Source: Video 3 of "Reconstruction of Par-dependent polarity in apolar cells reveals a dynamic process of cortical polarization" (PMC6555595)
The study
The authors use Drosophila S2 cells, a cultured line that is normally non-polar and non-adherent and has the Par-complex proteins Par3, Par6 and aPKC spread through the cytoplasm. They raise the level of Par3 and film where the Par complex goes.

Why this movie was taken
It looks at cells at a late stage, about 8 h after Par3 was switched on, when its level has become steady. Cells carry myc-Par3-mKate2 under a copper-inducible Metallothionein promoter, switched on with CuSO4 two days after transfection, plus Par6-GFP and aPKC under the actin promoter. Only Par6-GFP, the live marker for the Par complex, is shown (greyscale, brighter means more Par6-GFP). It is a 3D view built from spinning-disk confocal slices, 1 µm apart. One cell is near the centre and part of another is at lower left. The printed clock, read as h:min:s, runs from 0 to 16 min; zero is the start of the movie, not of induction. No scale bar; S2 cells are roughly 10 µm across.

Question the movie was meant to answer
How is Par6-GFP distributed in these cells at this stage, and does its arrangement change or stay the same over time?

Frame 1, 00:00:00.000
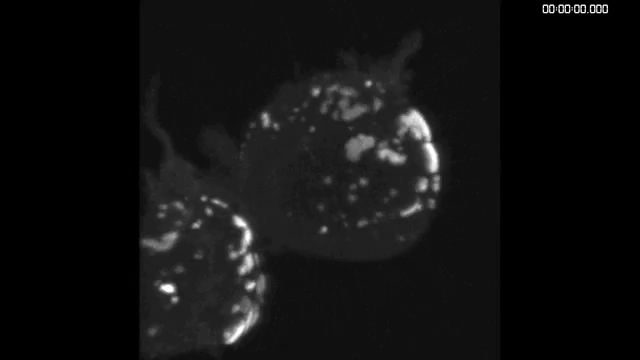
The Par complex in these S2 cells has left its usual diffuse cytoplasmic state and gathered into discrete cortical islands. Par3 is the scaffold: in other work it self-associates through its N-terminal domain (PMC5583741), contacts membrane lipids and binds Par6, which carries the kinase aPKC. aPKC can in turn phosphorylate Par3 and weaken their interaction (PMC2885938), and in polarized cells this kind of feedback helps confine the complex to one cortical domain. S2 cells normally build no such domain, so raising Par3 asks whether the complex can assemble and break symmetry largely by itself.

About 8 h after induction, the central cell holds Par6-GFP in patches ranging from dots to broad, irregular islands with sharp borders, separated by nearly empty cortex. The largest and brightest cluster along the side away from its neighbour, while much of the opposite surface is almost bare, so the cell already looks asymmetric. Islands differ in brightness, which could reflect how densely Par6 is packed or how deep each lies. The cytoplasm and thin protrusions are dim, suggesting that much of the Par6 has been recruited into the islands. The neighbouring cell has similar islands, many along one margin. One frame cannot tell whether they are fixed, drifting, or exchanging molecules with the cytoplasm.

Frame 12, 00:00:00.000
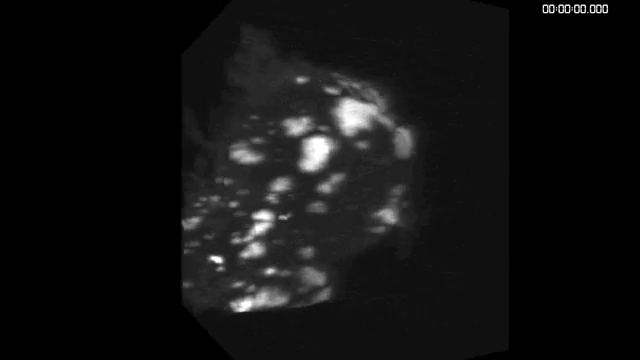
The Par complex has not had time to change: the clock still reads zero, and the same moment is being viewed from a new angle. The turn shows that Par6-GFP islands form a shell at the cell surface, with little signal in the interior. Two central islands that looked like neighbours slide past each other in opposite directions as the view turns, so they lie on opposite faces of the cell and are not fusing.

The bright arcs on the side away from the neighbouring cell open into broad, separate patches, joined by smaller ones and divided by dark cortex. They stay bright face-on, so their brightness does not come from being seen edge-on; they probably hold much of the assembled complex. Par6 is therefore concentrated in multiple membrane domains of unequal size, not one continuous cap. Coarser resolution in depth probably stretches their outlines here, so fine shape is unreliable. Stability remains untested until the clock runs.

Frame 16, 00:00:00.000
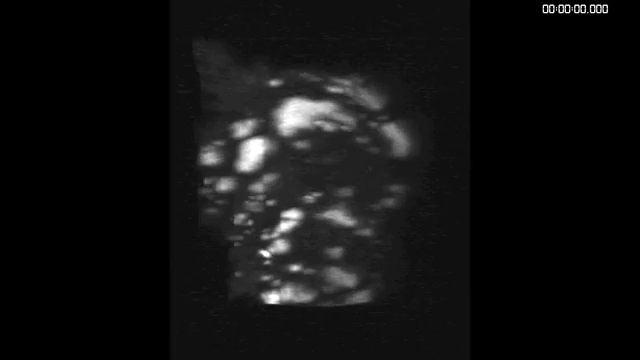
The Par complex still has had no time to rearrange: the clock remains at zero, and the islands slide past one another only because the cell is being turned further. This near-side view strengthens the case for recruitment to the cortex, since Par6-GFP patches now ring a broad, dim centre in the main cell.

The largest island, which looked compact before, opens into a long domain extending over the cell's curved surface. Some of the lobes now along its edge probably belong to smaller islands on the opposite face, as a small patch beside it slips behind it during the turn. Its irregular outline therefore cannot be read as branching or fusion. Par3 self-association, together with Par6 binding, could build domains of such unequal size, but whether they are fixed or still exchanging material cannot be judged at a single time point.

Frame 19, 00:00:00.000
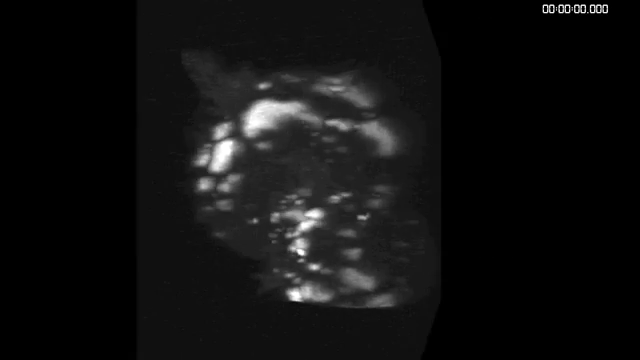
The Par complex is still held at its zero-time arrangement, and turning the cell further now separates islands that had overlapped. The lobes along the edge of the largest island come away as a distinct, elongated Par6-GFP patch, with a dark gap between them. This supports my guess that they belonged to another island on the opposite face, so the largest domain has not split. Where the two cells overlap, a dim, bar-shaped island likewise crosses a bright pair of islands and begins to emerge on their other side, while the pair keeps its narrow dark cleft. The bar and the pair therefore lie at different depths, and may not even belong to the same cell.

The main cell's outline is now marked by faint haze, probably Par6-GFP left in the cytoplasm, and a stretch of its edge near the neighbour carries almost no islands. Low cytoplasmic signal beside bright patches fits Par3 clustering drawing Par6 into cortical assemblies. It does not show what keeps neighbouring islands apart, or whether those gaps persist.

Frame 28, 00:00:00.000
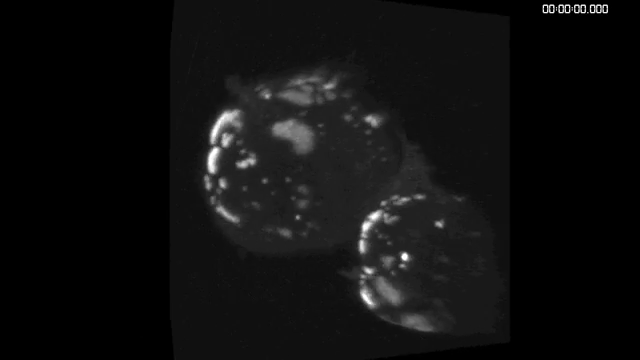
The Par complex is still at its zero-time arrangement, and with the cell now seen from nearly the opposite side, its islands prove to be thin sheets moulded to the cortex. The largest Par6-GFP domain, broad in the earlier view, narrows to a curved strip at the cell margin, in line with other segments separated by slim dark gaps. The kidney-shaped island opens face-on and looks dimmer than the strips, but it was just as dim when seen at the margin, so viewing angle does not explain the difference.

A bar-shaped island emerges from behind the neighbour's cluster and turns toward the main cell's far margin, so it belongs to the main cell. That cell's cortex facing the neighbour carries few islands, whereas the neighbour's facing margin is lined with them. Cell contact therefore does not simply attract or exclude the complex, which fits Par3-driven self-assembly without an obvious external cue but does not prove it.

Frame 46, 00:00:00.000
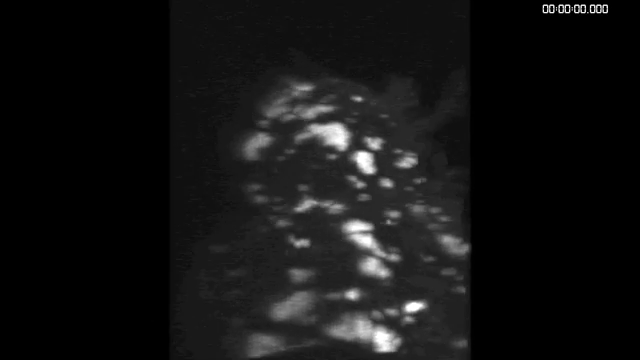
The Par complex remains at zero time, and the further turn shows that its cortical islands differ in Par6-GFP signal for reasons beyond viewing angle. The marginal strips on the main cell open into broad islands that stay as bright as before, while the kidney-shaped island slides behind the largest of them and stays dim even as it narrows at the cell edge. It probably holds less Par6 or is dimmed by lying deeper. Depth is a real possibility, because in this side-on view neither cell shows a very bright island on the face where the kidney-shaped one lies.

The neighbour's nearly continuous margin also resolves into separate domains, including a closely spaced pair with its dark cleft intact. The complex therefore assembles as many small domains in both cells. The two cells now overlap in view, and two islands moving in opposite directions almost meet, so this closeness reflects different depths, not fusion. Stability is still untested.

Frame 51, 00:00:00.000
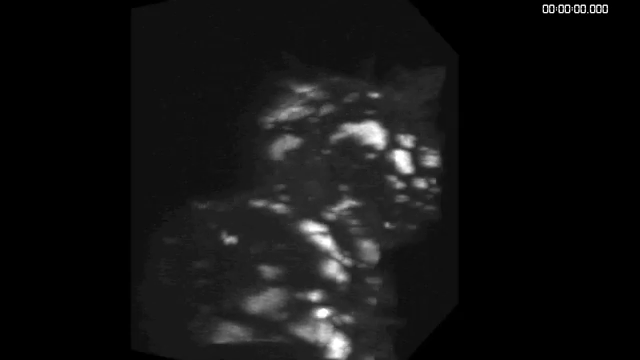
The Par complex is still at zero time, and the added turn helps to assign islands to cells. A seemingly joined Par6-GFP band where the cells overlapped comes apart into two islands that cross and move in opposite directions, so it was never one domain and nothing has split. In contrast, the main cell's largest island and its smaller companions travel together, as do the neighbour's closely spaced pair with its dark cleft. These are genuine neighbours on one stretch of cortex.

The main cell's middle stays almost empty even though islands on both faces show through, so both faces probably have sizeable bare areas there. Par3 assembly therefore seems to concentrate the complex locally rather than coat the whole membrane, though what leaves these areas bare is unknown. The straight cut through the outermost islands probably marks either the end of the imaged volume or a face flattened on the coverslip, so their full extent is uncertain. Stability remains untested.

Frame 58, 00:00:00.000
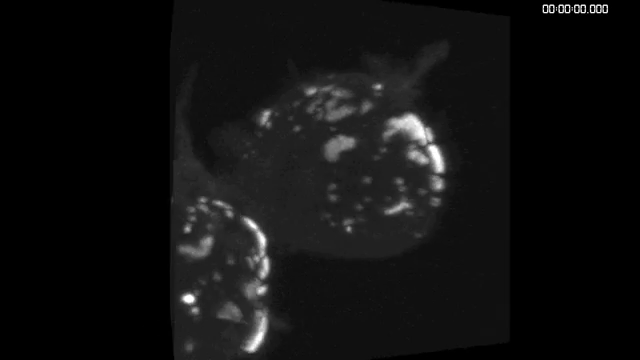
The Par complex is still at zero time, so the turn reveals its layout, not any change. The main cell's broad outer islands narrow to a thin, bright arc hugging the margin, with the slim gaps between them intact, which again points to Par6-GFP sheets lying against the cortex. One island slides from behind this arc into the cell outline, so the cluster wraps from one face to the other.

The dim patch that seemed to lie against the neighbour's bright margin passes across it and opens into a curved island inside that cell's outline. It therefore belongs to the neighbour's other face, and no domains have merged.

With the cells no longer overlapping, the main cell's neighbour-facing side is clearly almost bare, while the neighbour's facing margin is richly lined. Both cells' thin protrusions stay dim, so not all membrane recruits the complex; what excludes it is unknown. Stability remains untested.

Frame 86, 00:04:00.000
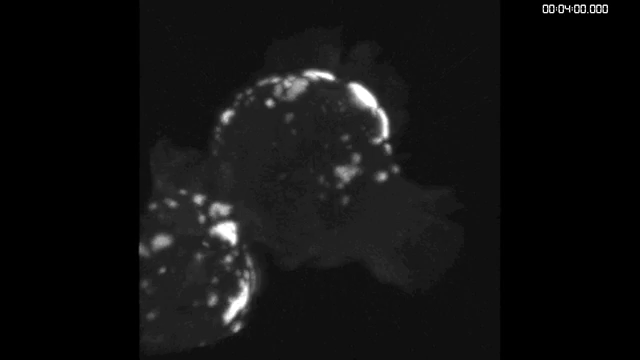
The Par complex is now being tested over time: its islands move with and around the cell but mostly remain distinct. After a last small turn the view holds still, so displacement over these 4 min is biological. Part of it is the main cell itself, whose body slides toward its neighbour by about a fifth of its width. Beyond that, the two brightest Par6-GFP sheets turn by nearly 20° about the cell's centre, from the flank to the upper shoulder, changing outline but keeping a narrow divide. The kidney-shaped island first becomes more compact and also travels toward the upper margin, and the lower half of the cell loses many of its dots. This shared direction suggests that the whole cell is rolling or its cortex is flowing, carrying assembled domains along.

Par3 self-association could keep such domains cohesive during transport, though molecules may still exchange. Small dots are harder to follow, so some may have merged, dissolved or moved out of sight. Meanwhile slender protrusions disappear and dim, broad sheets spread elsewhere, probably through actin-driven remodelling, without visible islands in them. The neighbour's islands also rearrange, yet the main cell's lower side toward it stays almost bare: asymmetry persists without a fixed pattern.

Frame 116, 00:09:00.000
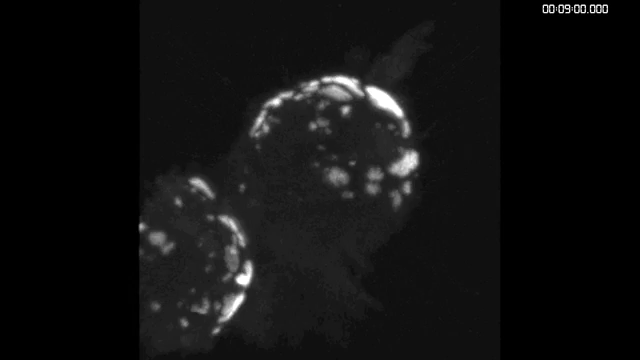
The main cell keeps its Par complex biased to the same part of the cortex, while individual islands still shift. The cell body moves back away from its neighbour and carries the island-rich cap with it. The brightest part stays on the far shoulder, so continued rolling, which I suggested earlier, now looks less likely. The cap also broadens: from 6 min a thin, nearly continuous chain of islands lines the shoulder toward the neighbour.

The domains are not locked in a rigid lattice. The strip beside the brightest Par6-GFP sheet draws away across a widening gap, then probably opens into the broad patch on the flank. The brightest sheet briefly becomes angular at 6 min as the margin beneath it deforms, then curves again, suggesting a flexible assembly that follows the membrane. The lobed kidney-shaped island smooths into a lens, possibly by rounding up, absorbing small pieces or turning in view.

One broad dim sheet retracts, another spreads beneath the cells and a protrusion extends near the bright cap, so cell-edge remodelling does not erase the asymmetry. The neighbour's margin also rearranges but still holds separate domains. A block of islands that appears below the main cell only at 8 min has straight edges and is a display fragment, not another cell.

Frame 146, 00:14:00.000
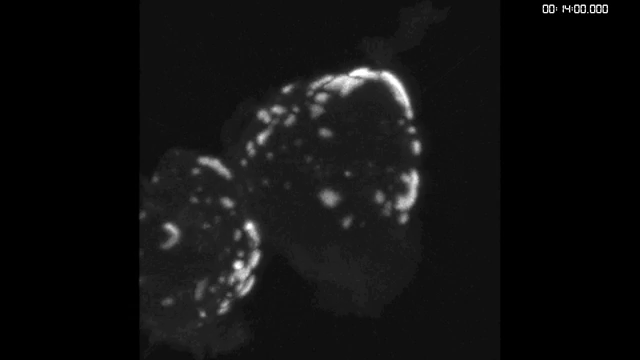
The main cell now changes shape, and its Par complex deforms with it without losing its overall bias. As the cell goes from round to an uneven, stretched outline, the brightest Par6-GFP sheet stays on the far shoulder but lengthens into a thin arc. The flank patch stretches, becomes lobed and ends as a bracket along the margin, and the lens-shaped island turns angular in the last two minutes.

Toward the neighbour, a nearly continuous chain loosens into separate islands that spread down that shoulder, so this side is less bare than I said earlier. Two adjacent islands drift steadily apart, while a nearby compact one keeps its form. Unequal movement argues against simple rolling; local cortical flow or stretching probably contributes.

In the neighbour, a patch bends into a crescent. These assemblies are therefore cohesive but pliable, plausibly a Par3 network tethered to a moving cortex. Whether touching sheets fuse, or molecules exchange, is unresolved.

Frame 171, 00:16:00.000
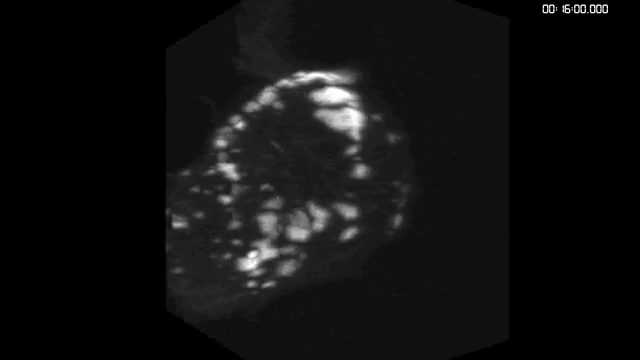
The Par complex ends the recording much as it began, as separate cortical islands biased to one side, although individual islands are still being remodelled. Over these last two minutes the main cell goes from its stretched outline back toward round. The brightest Par6-GFP sheet first thickens into an angular wedge, and by 16 min a gap crosses it. The clock then stops and the view turns, opening this region into two broad sheets with a dark cleft between them. The wedge therefore probably split under cortical strain, unless two sheets overlapped at 15 min.

The flank bracket now reads as shorter pieces, and the turn opens it into several lobes, so it may already have been several islands seen edge-on. The compact round island on the cell's lower part fades by about a third, perhaps by losing Par6 or shifting in depth, while the lens-shaped island near the cap changes little. The neighbour's crescent did not last, so it was a passing shape. Dim, ragged sheets keep spreading from the edge without islands; the bright spots over the lower sheet at 16 min vanish while the clock is stopped, so they are display fragments.

The asymmetry thus outlasts its individual patches over 16 min, consistent with continued Par3 clustering on a moving cortex. Molecular exchange remains untested; photobleaching would show it.

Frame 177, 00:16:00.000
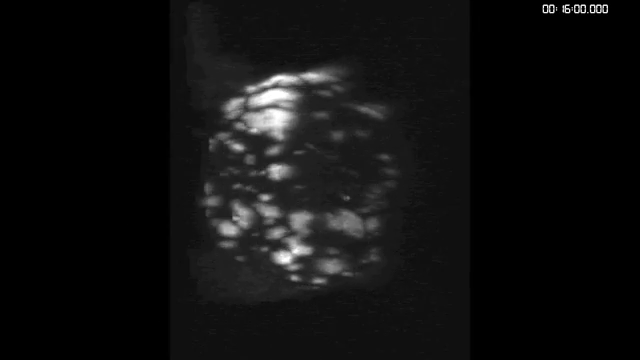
The Par complex is held at its final time point, so this turn tests which final domains are real. The two broad Par6-GFP sheets on the far shoulder travel together across the view and keep their dark cleft, so they are adjacent domains at similar depth on one stretch of cortex. This supports a real gap at 16 min, though it cannot show whether they were a single wedge a minute earlier.

The chain along the shoulder toward the neighbour opens into separate islands of unequal size, so it was not a continuous cap. In the lower cluster, where the two cells now overlap, a large dim island slides out from between brighter ones and moves the opposite way, so it lies at another depth and had not joined them. As the view began to turn, it came from beside the neighbour's facing margin, so it is probably the neighbour's. It stays dim from each angle, probably holding less Par6 or lying deeper.

A thin strip emerges from behind the bright pair, while the main cell's middle remains sparse. At the end, as at zero time, Par6 is recruited to discrete, unevenly distributed cortical domains.

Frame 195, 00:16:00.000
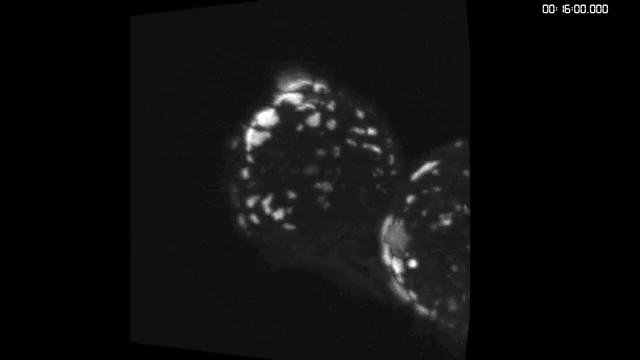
The Par complex is still held at 16 min, and this turn assigns the crowded lower islands to their cells. As the two overlapping cells come apart, the brightest lower cluster and the large dim island beside it move off with the neighbour, which confirms that the dim island is the neighbour's.

The main cell's two bright Par6-GFP sheets thin to strips at the margin, then broaden inside the outline with their cleft intact, confirming separate domains lying against the cortex. A smaller cluster remains on its lower flank, but the lower side toward the neighbour is almost bare, while the neighbour's facing margin carries a bright, segmented arc. The dim sheet below both cells holds no islands. Late-stage Par assembly is thus cortical, patchy and uneven in both cells; what positions it remains unknown.

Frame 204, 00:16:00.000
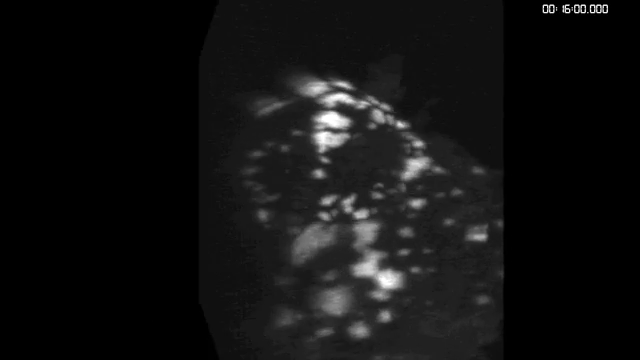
The Par complex is still held at 16 min, and this turn opens the neighbour's facing margin to show how its cortex is organised. Its seemingly continuous Par6-GFP arc becomes separate islands of unequal size scattered over a curved surface. The large dim island slides across the upper part of the arc, emerges on its other side and broadens, so the two lie at different depths and were never one domain. The upper part of the arc is no dimmer face-on than edge-on, and it stays less bright than the patches below it. The domains therefore differ in brightness whatever the viewing angle, through their Par6 content, their depth or both.

The main cell's two bright sheets still travel together with their cleft intact, and another strip emerges beside them at the shoulder. Its faint central islands slide the opposite way, leaving much of the middle bare. The cells' islands now crowd together only because the cells overlap in view, so this is no evidence of fusion.

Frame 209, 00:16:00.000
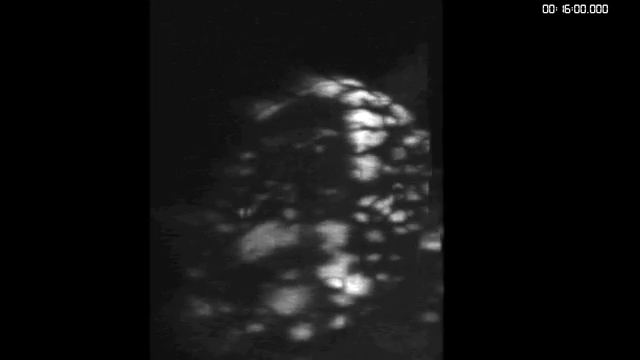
The Par complex is still held at 16 min, and this turn stacks islands from both cells in one line of sight. A large lobed Par6-GFP island moves opposite to the main cell's two bright sheets and ends just below them. It can be followed from the neighbour's margin, so it is probably the neighbour's, and the column they now form is an alignment in depth, not a new joined domain.

Most of the main cell's bright islands now sit along one flank, while the opposite side shows only faint, small ones. Several islands on the bright flank end along a straight line where the faint spread sheet also stops, supporting a cut by the end of the imaged volume, probably near the coverslip. The contrast between the two sides could therefore be partly optical, with signal lost in depth, as well as a real bias of the complex toward the substrate. The overlapping neighbour also covers part of this view, so it is a poor guide to how much cortex is bare. In the neighbour, a small bright island becomes distinct beside the brightest one, so that cluster contains more domains than were visible before.

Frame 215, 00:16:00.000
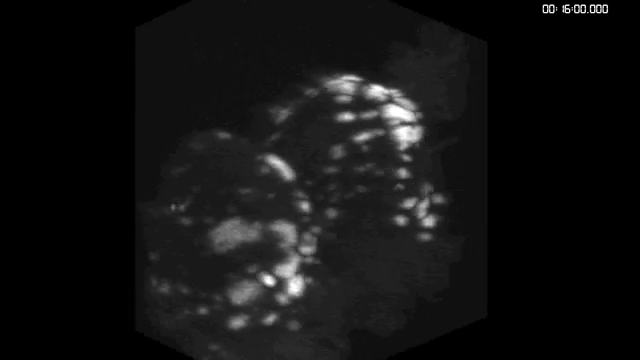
The Par complex is still held at 16 min, and this turn gives the clearest view yet of which domains each cell owns. The large lobed island beneath the two bright sheets leaves them and swings onto the neighbour's facing margin, narrowing to a curved strip, which confirms that it is the neighbour's.

The main cell's bias survives this separation: its largest, brightest Par6-GFP sheets cap the far shoulder, with smaller islands and strips emerging beside them and a dot cluster on the lower flank. Its lower side toward the neighbour is nearly empty.

A straight-edged island also joins the neighbour's margin, probably cut off where the imaged volume ends. That margin is again lined with separate domains, so facing another cell does not by itself exclude the complex. Each cell probably organises its own Par3-driven domains.

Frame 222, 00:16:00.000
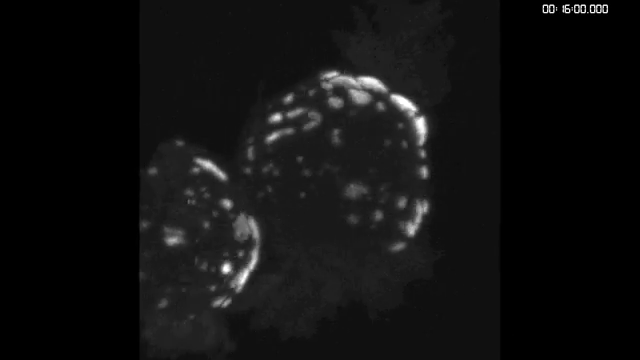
The Par complex is still held at 16 min, and this turn back to a nearly face-on view confirms thin, cortex-hugging islands with a lasting bias in the main cell. Its two brightest Par6-GFP sheets narrow into strips along the far shoulder, their cleft intact.

The cluster of separate dots on the lower flank lines up into a short bracket at the margin, so a bracket seen edge-on can be several islands in a row. A dim island leaves this cluster and moves inward, ending where the fading compact island lay when the clock stopped. It is therefore that island, lying on one of the main cell's faces. The neighbour's separate lobes likewise compress into a seemingly continuous arc.

The cells no longer overlap, and the main cell's lower, neighbour-facing side is almost bare. At this late stage, Par3-driven assemblies probably keep a cortical asymmetry even as individual islands move and deform, though what sets its direction remains unknown.

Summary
Raised Par3 probably clusters through self-association and recruits Par6, with aPKC as its usual partner, to the membrane. By 0 min, about 8 h after induction, Par6-GFP in both cells forms separate cortical islands, from dots to broad thin sheets, around a dim interior. Turning the view at 0 and 16 min shows that they hug the surface and that some apparent joins are only overlaps in depth, sometimes between islands of different cells. In the main cell the largest, brightest islands favour the side away from its neighbour.

From 0 to 4 min the main cell slides about a fifth of its width toward its neighbour while its sheets turn nearly 20° from the flank to the upper shoulder. By 9 min the cell has moved back, and a chain of islands lines the shoulder toward the neighbour. By 14 min the cell stretches, its sheets bend and lengthen, and neighbouring islands separate unequally. By 16 min it is rounder, a bright wedge has probably split, and one compact island has faded. Domains therefore behave as cohesive but pliable assemblies, plausibly carried by a moving cortex, and the overall bias outlasts their arrangement.

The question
Par6-GFP lies in discrete, unequal cortical islands separated by nearly bare membrane, neither diffuse nor a single continuous cap. The rotated views at 0 and 16 min show this clearly. The patchy organisation persists throughout. The main cell's bias persists too, though it shifts toward the upper shoulder and weakens as islands line the shoulder facing the neighbour; the lower side toward the neighbour stays nearly bare. The detailed arrangement changes as islands move, deform and perhaps split. The movie thus answers the distribution question clearly and the stability question partly. It covers only 16 min and two cells, one incomplete; overlap in depth makes fusion and splitting uncertain, and molecular exchange is not measured. Islands keep their brightness as the view turns, but those far from the probable coverslip side are dimmer, so Par6 content cannot be compared across depth. Without Par3 or aPKC signal, it shows Par6 directly and the whole complex only by inference.

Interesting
1. Closely spaced islands often keep narrow dark clefts, even while moving. Cortical structures or limited membrane mixing might prevent fusion, or the domains may be gel-like. The gaps are clear; the cause is a guess. In other work, Par3 fragment-Par6 condensates fuse and exchange protein within about 10 s (PMC7211019), so persistent clefts would be notable. Imaging actin and membrane at higher resolution, and bleaching half an island, would test this.

2. Thin protrusions and spreading sheets contain no visible islands. Their actin or lipids might exclude the complex, or thin, fast-changing membrane may simply give clusters no time to grow. I am fairly confident of the absence, but not of its cause. Co-imaging Par3, actin and phosphoinositides, then blocking protrusion with an Arp2/3 inhibitor, would help.

3. Islands move unequally and bend as the cell changes shape, suggesting local cortical flow or strain. The movement is clear, but rolling may contribute. In the same study's film of a Latrunculin B-treated cell, flat islands become thick, bulging bodies within about 10 min, so F-actin probably helps hold them flat against the cortex. Tracking islands against myosin and inert membrane markers, with and without actomyosin inhibitors, would separate flow from rolling.

